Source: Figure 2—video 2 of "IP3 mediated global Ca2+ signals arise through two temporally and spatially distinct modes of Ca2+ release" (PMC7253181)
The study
The authors image calcium release from the endoplasmic reticulum through IP3 receptors in cultured human cells. They use image processing to look for brief, local release events (puffs) during cell-wide calcium signals.

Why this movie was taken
It compares three wild-type HEK293 cells given increasing amounts of i-IP3, a slowly degraded IP3 analogue released from a caged form by a UV flash (arrow on the traces, near 10 s). Cells are loaded with the calcium dye Cal520, bathed in calcium-free medium with EGTA, and imaged near the plasma membrane by TIRF at about 125 frames per second. Rows, top to bottom, are labelled slow, intermediate and fast, in order of increasing i-IP3 release. Left: Cal520 fluorescence ratio (cyan outline). Middle: SD image (yellow outline), the running standard deviation of rapid fluorescence fluctuations, corrected for photon noise. Right: whole-cell traces of both in matching colours, 0 to 50 s. Outlines mark the TIRF footprint. Scale bar 10 µm.

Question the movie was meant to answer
When and where do rapid local calcium fluctuations occur relative to the overall calcium level, and does this vary with the amount of i-IP3 released?

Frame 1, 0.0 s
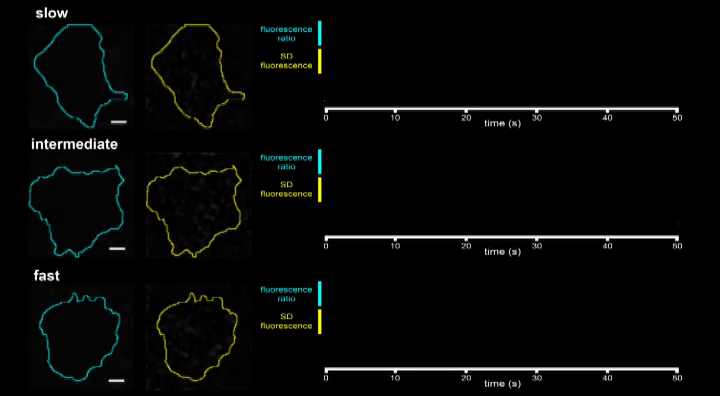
These three HEK293 cells store calcium in the endoplasmic reticulum, where SERCA pumps keep it far above the cytosolic level. IP3 receptors, calcium channels in the ER membrane, release it when they bind IP3 and cytosolic calcium together. Because modest calcium promotes opening, one channel can recruit its clustered neighbours into a brief local puff, and in other work puffs can trigger neighbouring clusters and build a cell-wide signal. High calcium inhibits the receptors, and pumps then clear the cytosol. With EGTA outside, entry across the plasma membrane is essentially removed, so any rise should come from internal stores. The flash will uncage different amounts of slowly degraded i-IP3, testing whether release stays punctate throughout the rise or gives way to a smoother, more diffuse liberation.

For now the cells are at rest, with their i-IP3 still caged. Cal520 ratio is dark across all three footprints, as expected when cytosolic calcium is at baseline and the receptors lack enough agonist to open. The SD images hold only faint mottling with no distinct hotspot, probably residual noise after the photon-noise correction, so there is no sign of puffs near the membrane. All three cells therefore start from a similarly quiet state.

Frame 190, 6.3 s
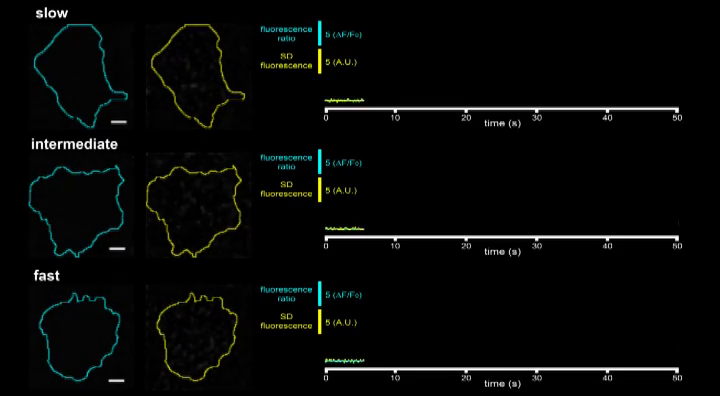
The three cells stay at rest, their IP3 receptors still effectively shut because the i-IP3 remains caged; the traces have run only to about 5.5 s, short of the flash. Whole-cell Cal520 ratio and SD both run flat in every row, so resting leak from the ER, which is known to occur in cells generally, is probably being balanced by SERCA uptake without any net rise near the membrane. The faint SD speckle shifts from moment to moment and no spot persists or brightens, which supports the earlier reading of it as residual noise rather than puffs at fixed receptor clusters.

This steady stretch also shows that several seconds in calcium-free EGTA medium and under imaging light do not by themselves set off detectable release. Activity that appears after the flash can therefore be credited more confidently to i-IP3, and differences between rows to its dose rather than to different starting states.

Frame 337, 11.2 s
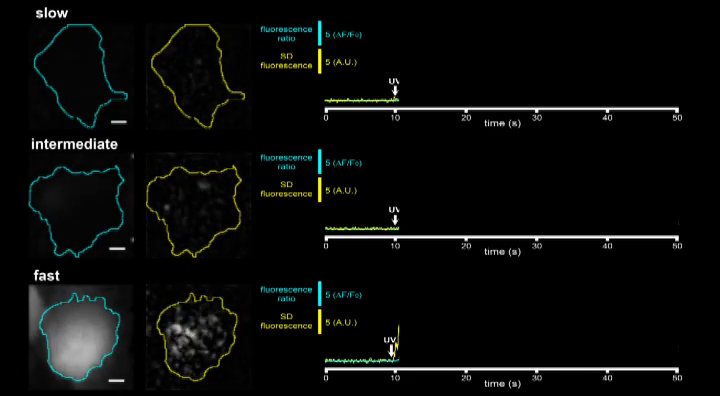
The flash has freed i-IP3, and the strongly stimulated fast cell is emptying ER calcium into its cytosol from one focus. Intense SD spots appear in one interior region about half a second after its flash, close to the 0.4 s puff latency measured in other HEK293 cells (PMC5702060), while the Cal520 ratio is still dark. The spots multiply and merge there, a ratio focus brightens beneath them, and calcium spreads outward to the far margin within about 0.8 s as SD activity scatters more widely. This order fits IP3 receptor clusters firing as puffs, with released calcium diffusing and recruiting clusters farther out; recruitment itself is inferred. Whole-cell SD peaks when the ratio has covered only about a fifth of its eventual rise.

The intermediate cell fires its first puff about a second after its flash, an intense SD spot near one margin with a faint ratio patch beneath it. The slow cell also responds: one interior site flares almost at the flash, and again about a second later at nearly the same place, with no ratio change. The lower dose has therefore not delayed its first puff, unless that one was spontaneous; it gives fewer puffs, too sparse to spread.

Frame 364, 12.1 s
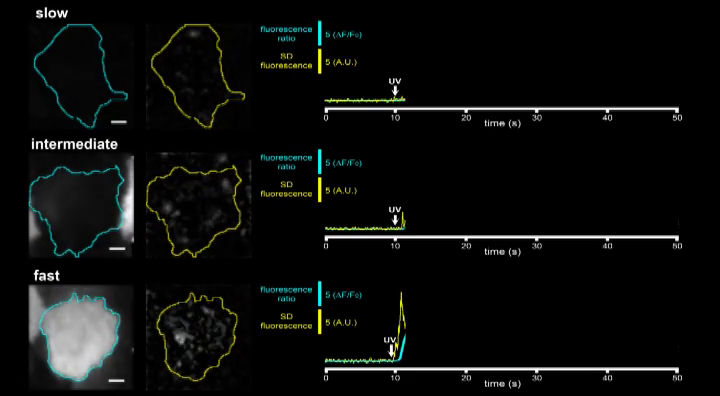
The fast cell's calcium release is becoming less punctate while its cytosolic calcium is still climbing. Whole-cell SD peaked about one and a half seconds after the flash and has fallen to roughly a third, its favoured region still flaring, while the Cal520 ratio has gone from about a fifth to over four-fifths of its rise. Continued rise means release still outpaces removal, so the stores cannot simply be empty. Puff sites may be inhibited by high calcium, or liberation may be shifting to a smoother mode; dye nearing saturation could also mute fluctuations.

The intermediate cell is now puffing repeatedly at several sites. SD spots flare and vanish within fractions of a second, and one near the side that brightens first recurs at the same place, while the ratio has barely moved. Each cluster probably opens briefly, then closes before recruiting the whole cell. Its neighbours already fill with calcium, suggesting that cells differ in sensitivity or caged i-IP3 loading. The slow cell adds a spot near its margin, away from the interior site that fired first, so more than one of its clusters is responding, still without a global rise.

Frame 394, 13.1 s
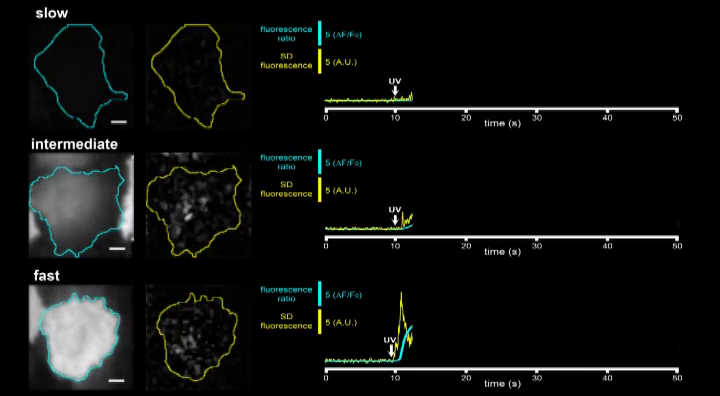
The intermediate cell is moving from isolated puffs to a cell-wide calcium rise, its Cal520 ratio already near two-fifths of its eventual peak. Its SD spots become more numerous and change within fractions of a second, clustering in the half of the footprint that brightens first. The opposite side stays darker even though it borders a calcium-filled neighbour, so the signal probably grows from the cell's own active IP3 receptor clusters. Calcium from overlapping puffs likely diffuses, merges and sensitizes more receptors, and whole-cell SD climbs steeply.

In the fast cell, a burst of flares in its favoured region briefly lifts SD again, to about two-fifths of its peak, before it falls below a quarter as calcium approaches its maximum. Scattered flickers persist, so local release is subdued rather than abolished. The slowing rise may reflect a draining ER, receptor inhibition or faster removal.

The slow cell fires a patch of several interior SD spots at once, with a very faint Cal520 brightening beneath them. Its whole-cell ratio barely lifts, so this small group of puffs loses its calcium to diffusion and removal before it can recruit the rest of the cell.

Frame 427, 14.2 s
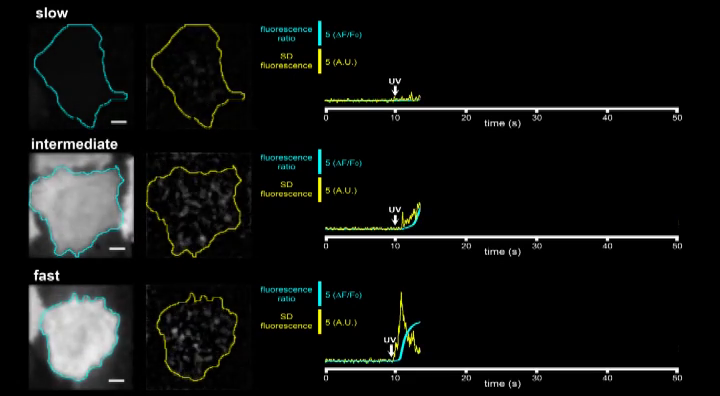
The intermediate cell turns its patchy release into a cell-wide calcium rise within about a second. The Cal520 ratio doubles to roughly four-fifths of its eventual peak and spreads from the side that brightened first, until the darker side has nearly caught up. SD activity follows the same path: spots crowded in the first half give way to flares toward the far margin and lower edge, then to dimmer, scattered flickers. This fits calcium diffusing into less active regions and recruiting IP3 receptors there, although delayed responses to i-IP3 alone could look similar. Whole-cell SD peaks about 3.5 s after the flash, with the ratio only around half-way up, and is already falling, so puffing starts to wane here too while calcium is still climbing steeply. Its peak stays well below the fast cell's.

The fast cell's ratio has reached its crest, so release and removal are about balanced. Its SD is below a quarter of its peak, yet scattered flickers persist, so some clusters can still fire in high calcium.

The slow cell makes another brief SD flare at two interior sites with no appreciable ratio rise, supporting sparse puffs that fail to spread.

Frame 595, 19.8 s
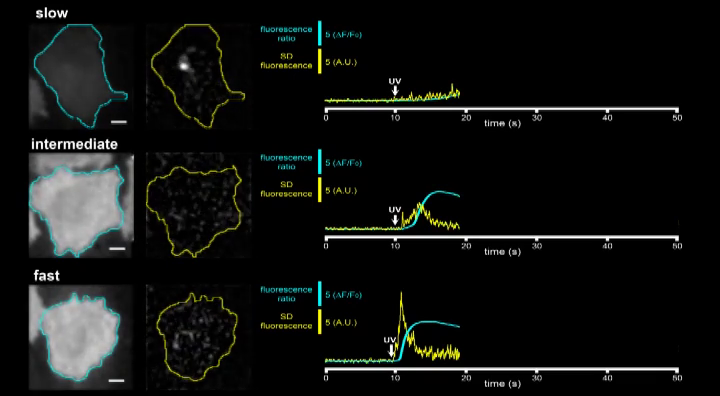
The intermediate cell has now run the fast cell's sequence more slowly: its local release fades while cytosolic calcium is still rising. SD has fallen close to baseline, while the Cal520 ratio kept climbing for nearly three seconds after the SD peak, crested and began to decline. Because suppression starts well below the ratio's maximum, dye saturation is a less likely sole cause. A smoother release, perhaps with ER depletion or receptor inhibition, probably sustains the late rise until removal wins. Both cells reach similar ratio peaks, so dose has mainly changed the speed and the intensity of early puffing.

The fast cell's calcium has declined by about a sixth, and its SD flickers stay above baseline, suggesting some residual cluster activity.

The slow cell puffs more often and more strongly, about five bright flares a second, nearly all in one interior region; one site there fires brilliantly near 18 s and again now. Its ratio climbs steadily to about a fifth of the other cells' peaks, so puffs precede the global rise here too, probably adding calcium that sensitizes more receptors.

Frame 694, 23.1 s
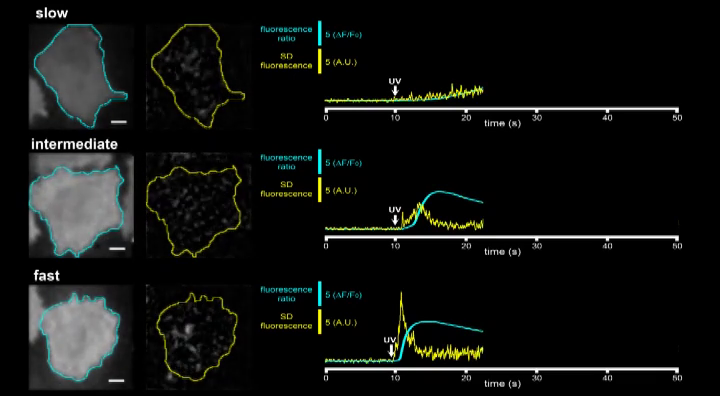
The slow cell is building its cell-wide calcium rise from many small releases. Its very bright puff is gone within about half a second, but strong SD flares keep coming, about six a second, nearly all from the same interior region, and the exact site that fired then flares again just now. Dimmer spots appear across the interior and near the tapered end. The Cal520 ratio nonetheless climbs gradually and almost evenly across the footprint, with no visible wavefront. Individual puffs probably end quickly while their calcium diffuses and accumulates, because release slightly outpaces removal.

The intermediate and fast cells are clearing calcium, the ratio falling steadily in both. Since i-IP3 degrades slowly, agonist loss is an unlikely main cause; draining stores, receptor inhibition and pumping out into EGTA medium are more plausible.

The fast cell still flares repeatedly in the interior region where its signal began, its SD staying above baseline, whereas the intermediate cell keeps little more than dim speckle at a comparable ratio. This favours some persisting cluster activity over a brightness-related noise residue alone.

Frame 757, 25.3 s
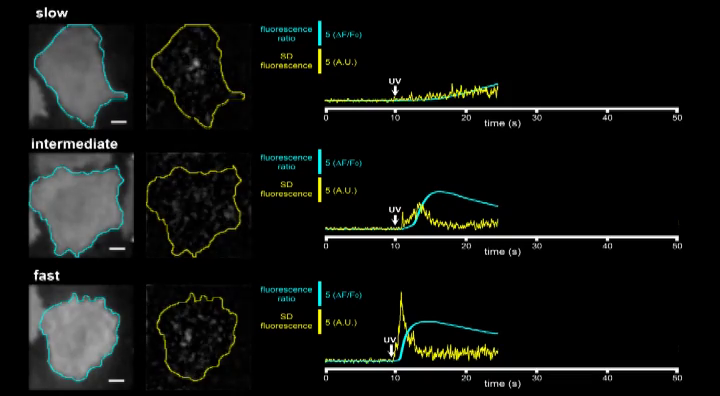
The slow cell keeps feeding its calcium rise with repeated puffs from a favoured group of release sites. SD flares recur in the same interior region at about nine bright ones a second, the highest rate so far, some from one fixed spot and others from neighbours, each fading in under half a second. Clusters there probably open, close and recover, or take turns; in other HEK293 cells puff sites stay put for many minutes and stronger stimulation makes existing sites fire more often (PMC5702060). Cal520 ratio still brightens evenly, as expected if released calcium spreads faster than it is cleared.

Whole-cell SD has stopped climbing much while the ratio rises steadily to nearly half of the other cells' peaks. This may be an early sign that smoother release is taking a larger share, although steady puffing that outpaces removal would also raise calcium. The ratio trace crossing SD means little by itself, since their units differ.

The intermediate and fast cells continue clearing calcium. The fast cell's interior sites still flicker, while the intermediate cell shows only dim, shifting patches, too weak to establish renewed puffing.

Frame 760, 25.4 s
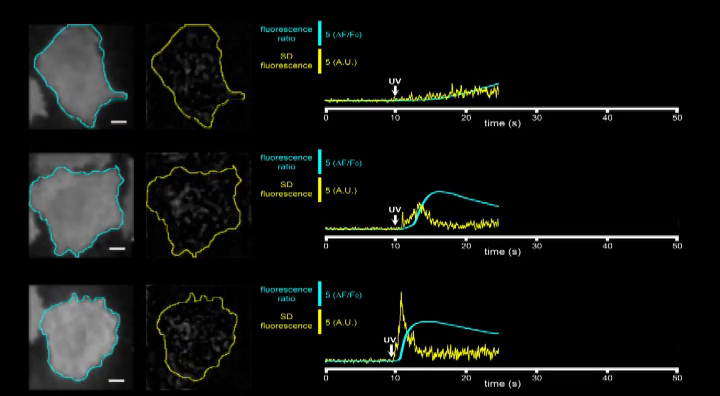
The three cells' calcium state does not visibly change over this roughly tenth of a second: the Cal520 ratio still creeps up in the slow cell and falls slowly in the other two. Whole-cell calcium reflects the sum of release, diffusion, buffering and pumping, so it barely moves in so short a time.

Local signals can change this fast. The slow cell's brightest interior SD spot has faded to dim, scattered speckle, consistent with a receptor cluster closing and its calcium dispersing while the accumulated cytosolic calcium remains. One fading spot is no larger than the usual flicker, so it does not show that puffing is ending. The intermediate cell's dim SD patches have rearranged without forming a lasting hotspot, and the fast cell's interior sites still flicker, so neither shows a new phase of release.

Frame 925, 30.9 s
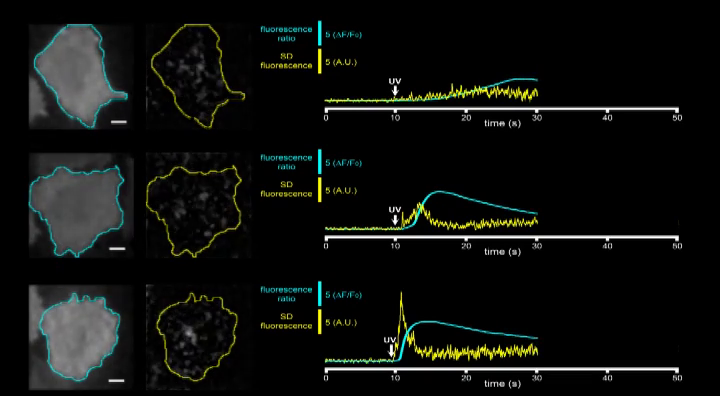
The slow cell's calcium crests near 28.5 s, at a little over half the other cells' peaks, and has just begun to fall, so removal now slightly exceeds release. Its puffing eased first: bright SD flares drop to about half their earlier rate and whole-cell SD declines gently from its broad maximum at 21–26 s, while the Cal520 ratio was still rising. This is a weaker version of the other cells' sequence, and unlike in the intermediate cell local activity has not collapsed by the crest. Slower puffing against pumping that strengthens as calcium rises could explain the crest, so the smoother release suggested earlier is possible but not required. Lower cytosolic calcium or better-filled stores may have spared its receptor clusters.

The other cells keep clearing calcium, the intermediate cell to less than half its peak. The fast cell's favoured interior region flares strongly and repeatedly, so its stores still hold releasable calcium. SD drifts slightly upward in the intermediate cell, with somewhat clearer spots, as its ratio falls. Receptors may be recovering from inhibition or stores partly refilling, though a photon-noise correction that subtracts too much in bright cells would give a similar drift in the trace.

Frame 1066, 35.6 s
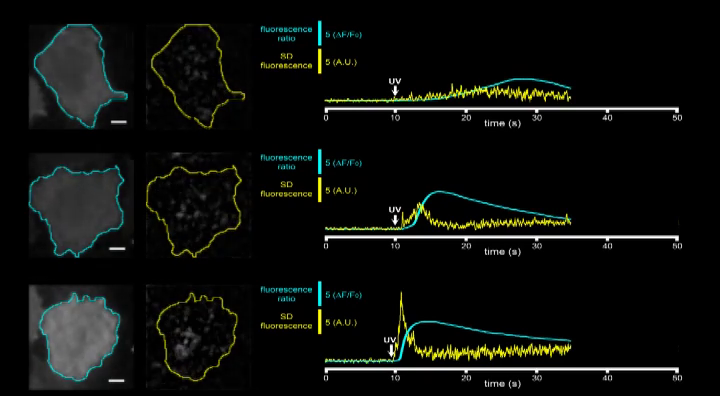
The slow cell is clearing calcium as its puffing wanes. Its Cal520 ratio dims across the footprint to about half of its peak, while bright SD flares thin to about two a second and whole-cell SD drops to less than half of its maximum, though single interior spots still flare and vanish. On the way up, near 21–22 s, the same ratio level came with more than twice this SD. The loss of local release alone could therefore tip the balance toward removal. A waning smooth release that SD misses, slowly activated plasma-membrane pumps or a draining ER could also contribute.

The intermediate cell has lost about three-quarters of its peak rise, yet its bright SD spots become more frequent, recurring at a few interior sites and one near a margin, so its slight SD recovery is unlikely to be only a noise effect of falling brightness. The fast cell, still near half its peak, flares repeatedly in its favoured region as SD edges upward. Together these suggest that some receptor clusters in both cells continue to fire, even more readily than before, while removal exceeds total release.

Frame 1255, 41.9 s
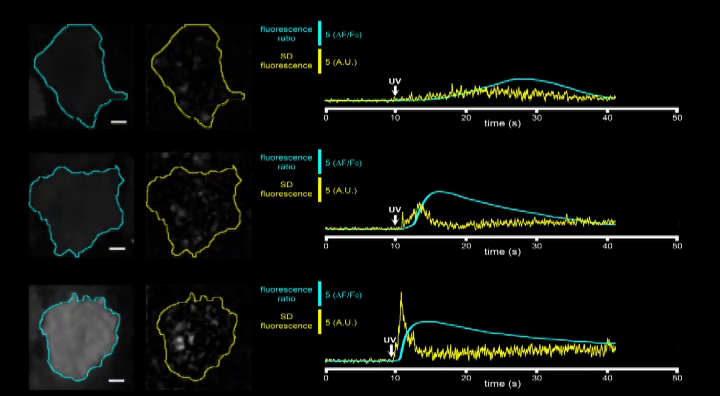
The slow and intermediate cells have now removed most of their released calcium, with their Cal520 ratios near baseline, while the fast cell still holds a little under half its peak rise. The slow cell clears fastest: weaker i-IP3 drive probably leaves less continuing release for pumps to oppose. Its SD also declines, though single puff-like flares still appear, one in the interior and a fainter one near the tapered end.

The intermediate cell keeps its recovered SD as calcium falls, with spots flaring in the interior and near one margin. Fluctuations this persistent at near-baseline ratio strengthen the case for real puffs over brightness-related noise. Agonist and some store calcium evidently remain, but partly drained stores may make these puffs too small to rebuild a global signal.

The fast cell's decline is flattening as its favoured region flares, with a brief SD burst near 40 s, its strongest since the initial rise. Continuing release probably slows clearance, yet the ratio shows no upturn.

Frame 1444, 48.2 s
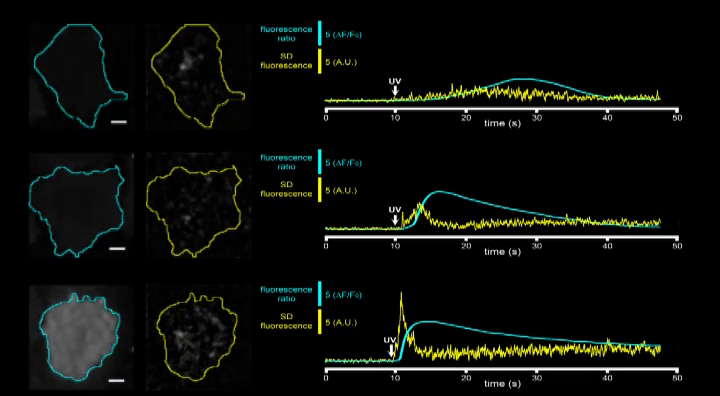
The slow cell can still fire a strong puff after clearing nearly all of its calcium rise. At about 47.2 s an interior site flares as intensely in SD as its brightest earlier puffs, with a faint matching spot in the Cal520 ratio; about a second later it flares again more weakly. It is the same site that fired repeatedly while calcium was rising, so its receptor cluster has stayed in place and responsive for almost 30 s. The whole-cell ratio stays near baseline. At least some stores therefore remain releasable, so complete ER depletion cannot explain the end of its global signal. This puff probably failed to recruit enough other clusters; partly drained stores or lasting inhibition elsewhere could limit its spread.

The intermediate cell's ratio is almost back to baseline while its SD falls only slightly and occasional bright spots return to earlier sites, further separating local fluctuations from bulk calcium. The fast cell still retains about 40% of its peak rise and declines slowly as its favoured region keeps flaring, consistent with continuing release opposing removal. Across all three cells, late puffs continue without rebuilding a cell-wide rise, so puffing alone does not guarantee one.

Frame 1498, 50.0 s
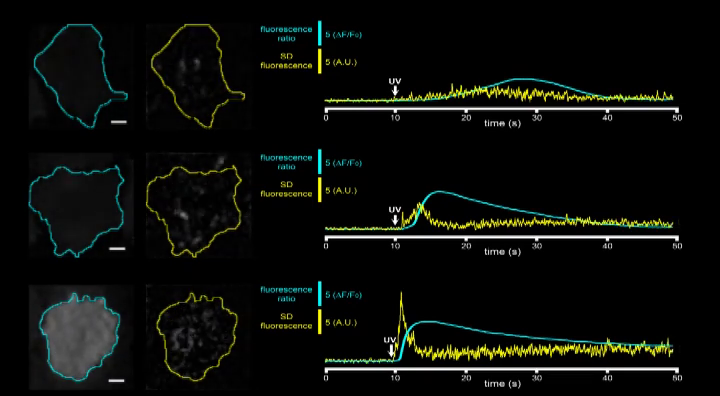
All three cells end the recording still making brief local releases that no longer build into a cell-wide signal. In the slow cell, the site of the last strong puff flares once more and fades within about a third of a second while the ratio stays at baseline. The intermediate cell's SD spots come and go, several returning to one interior site, and the fast cell's favoured region flares repeatedly, once very brightly, with its ratio still near 40% of its peak rise. Slowly degraded i-IP3 is probably still driving receptor clusters, with pumps outpacing their output.

Across the movie, local fluctuations lead the global rise in every cell. More i-IP3 does not order the very first puffs, since the slow cell fired one almost at its flash; it makes them more frequent, so they peak higher and sooner and calcium spreads within seconds. In the fast and intermediate cells they fall while calcium is still climbing, which points to a smoother release sustaining the late rise. In the slow cell they level off and ease only gently before the crest. With one cell per dose, and no direct measure of ER calcium, receptor inhibition and partial store depletion cannot be separated as causes of that fall.

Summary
HEK293 cells hold calcium in the ER. IP3 receptors release it when i-IP3 and modest cytosolic calcium act together, so puffs can recruit neighbouring clusters; pumps clear the cytosol. All three cells were quiet until the flash near 10 s. The fast cell puffed in one interior region about half a second after its flash; calcium spread from that focus across the footprint in under a second. Its SD peaked near 10.7 s and its Cal520 ratio crested near 14.5 s. The intermediate cell puffed from about 10.9 s at scattered sites; its SD peaked near 13.4 s and its ratio near 16 s. The slow cell fired one puff almost at the flash, then sparse ones for several seconds before its ratio rose clearly from about 16 s, cresting near 28.5 s at a little over half the others' height. In the fast and intermediate cells, SD collapsed while calcium still climbed, so a smoother release probably sustained the late rise. By 50 s the slow and intermediate cells were near baseline and the fast cell kept about 40% of its peak rise, yet all three still showed local flares.

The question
Local fluctuations begin before the global rise in all three cells. In the fast and intermediate cells they peak when the ratio is about a fifth and a half of the way up, then fall while calcium is still climbing (12.1 and 14.2 s). The slow cell's weaker SD spreads through the rise, is broadly maximal at 21–26 s, eases before the crest and drops to less than half by 35.6 s. More i-IP3 makes the main bout of activity earlier, briefer and more intense, mainly by raising puff frequency; the first puff itself did not follow dose. Strong flares concentrate in about a fifth of the footprint in the slow and fast cells and are more scattered in the intermediate cell, while the ratio becomes nearly uniform. The movie answers timing clearly, location partly (TIRF sees only release near the membrane) and dose partly, with one cell per level. It does not establish why puffing falls. In a companion movie from this study, a cell with a partly depleted ER shows a global rise with almost no SD activity, so store depletion is a plausible cause.

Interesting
1. Puff sites persist. The fast cell flares in the region where its signal began until the end, and one slow-cell site fires at about 18, 20, 23, 24.5, 47 and 49 s. Recurrence is nearly certain, and other work finds immobile puff sites in HEK293 cells (PMC5702060). Why these sites are privileged is unknown; map them against tagged IP3 receptors and ER.

2. The intermediate cell's SD recovers slightly as calcium falls, and its bright flares become several times more frequent between about 24 and 40 s. Receptors may recover from inhibition, or stores partly refill, without enough release to rebuild a global signal. I am fairly confident these are puffs, but part of the trace's drift may come from the photon-noise correction, because SD dips below baseline in the bright, store-depleted companion cell. An ER calcium sensor and a second flash would help separate the causes.

3. The slow cell returns near baseline about 12 s after its crest, whereas the fast cell remains elevated after 35 s. Continuing release may oppose pumping, but cells may differ in pump capacity. This is tentative with one cell each; block IP3 receptors during the decline and compare clearance across many cells.

